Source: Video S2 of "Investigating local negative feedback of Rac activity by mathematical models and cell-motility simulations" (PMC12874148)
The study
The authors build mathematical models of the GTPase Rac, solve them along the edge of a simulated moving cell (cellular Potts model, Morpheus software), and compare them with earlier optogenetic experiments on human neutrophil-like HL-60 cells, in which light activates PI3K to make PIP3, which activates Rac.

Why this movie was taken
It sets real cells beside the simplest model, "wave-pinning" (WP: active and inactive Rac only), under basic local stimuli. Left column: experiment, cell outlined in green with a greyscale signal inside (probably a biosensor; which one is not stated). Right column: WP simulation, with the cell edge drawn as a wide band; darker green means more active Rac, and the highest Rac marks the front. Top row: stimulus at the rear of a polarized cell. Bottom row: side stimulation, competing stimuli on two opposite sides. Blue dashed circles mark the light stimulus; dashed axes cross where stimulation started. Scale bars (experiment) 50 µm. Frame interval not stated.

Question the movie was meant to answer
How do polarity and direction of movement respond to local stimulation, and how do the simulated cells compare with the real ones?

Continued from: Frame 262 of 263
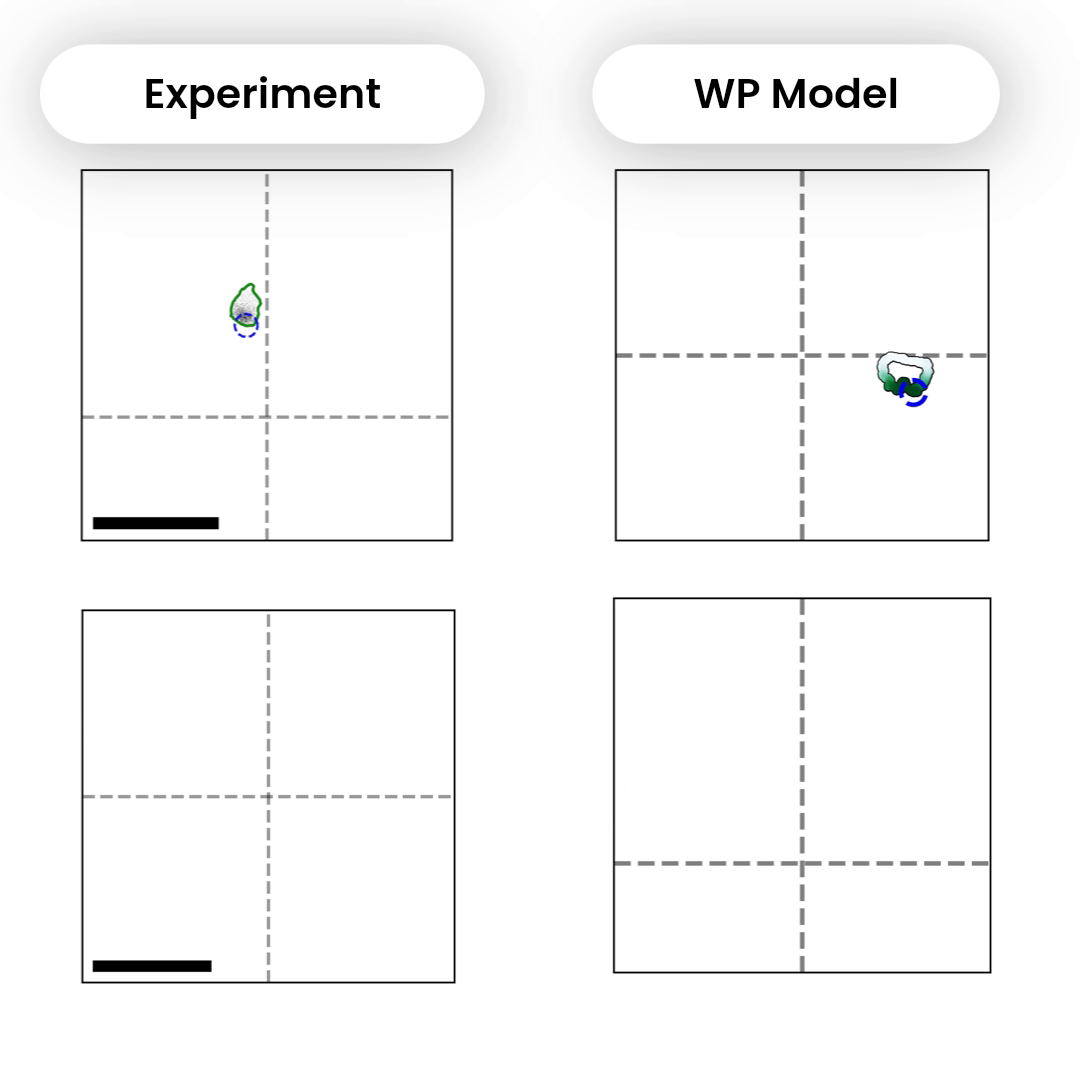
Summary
An HL-60 cell crawls by keeping one front, where active Rac drives protrusion, and retracting its rear. In the wave-pinning model, self-activation sustains a Rac cap, and a limited inactive pool stops it spreading. All four cells moved with one front before light (frames 1–29).

Side light redirected both lower cells. The HL-60 cell was turning by frames 61–66, and its faint signal swung from the old front to more than halfway toward the lit side by frame 76. The model's cap slid to the lit flank and its body followed by frames 76–88. Both then migrated toward the light and left the field.

Rear light failed to overturn either upper front at first (frames 42–124). The model's cap then slid down one flank (frames 124–166), reversing the cell by frame 176, although its peak entered the light only when the spot moved to mid-front near frame 208. The HL-60 cell's front began to slide at frames 163–176, faced sideways by 186–199, pushed out its lit flank by 217 and moved toward its original rear by 238–262. Its signal axis rotated steadily through about 160° with its movement. Both upper cells turned round without a visible second front.

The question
The movie answers partly. Side light steers both cells readily (frames 61–100), whereas rear light reverses them only after long resistance (model, frame 176; HL-60, frames 238–262). This agrees with published work, where rear-lit HL-60 cells responded slowly and tended to make u-turns (PMC10553818); in another optogenetic system, RhoA and myosin II made the rear refractory (PMC8595366). The model captures single-front polarity and reversal by turning, but its body lagged in the side turn, and it lacks the real cells' stretch-and-snap tail retraction.

Each panel advances at its own interval, so frame numbers do not compare model and real speeds. If light began after one minute, as in the published assay, the side-lit cell was turning within about half a minute of light, while the rear-lit cell's front began to slide after about 3.5 minutes and pointed into the light after about 5.5. There is one cell per condition and no unlit control, the side-stimulated cell's signal is weak, and spontaneous turning cannot be excluded. The upper model also turned close to its panel edge. No opposing stimulus was visible, so competition between two sides is not tested.

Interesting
1. Rear light may work mainly by capturing a front that has already drifted sideways. The model's cap shifted before light reached its edge (frames 124–135), and the HL-60 front slid sideways while its lit rear stayed faint (frames 163–199). Once the cell faces sideways, the same spot lights its flank, a more responsive site. Confidence is moderate for the model, low for the cell. Repeated runs with and without light, or light placed at set distances from the cap edge, would test this.

2. The HL-60 signal repeatedly faded and regathered: without turning at frames 52–66 and 98–121, and with a new direction at 232–262. Fading alone therefore does not cause a turn, but a front may be easier to move while weak. In the published TIRF assay the signal also depends on contact with the glass, and the outline shrank in the second fading, so contact, thickness or real loss of active Rac could contribute. Confidence is low; a ratiometric Rac sensor with a membrane marker would help.

3. HL-60 tails stretch, then snap in, often between two successive time points (frames 25–26, 112–124, 158, 195–199), probably through delayed adhesion release and contraction. The pattern is clear, its cause uncertain. Inhibiting ROCK or myosin, or varying adhesion, would test the cause and whether contractility delays reversal.

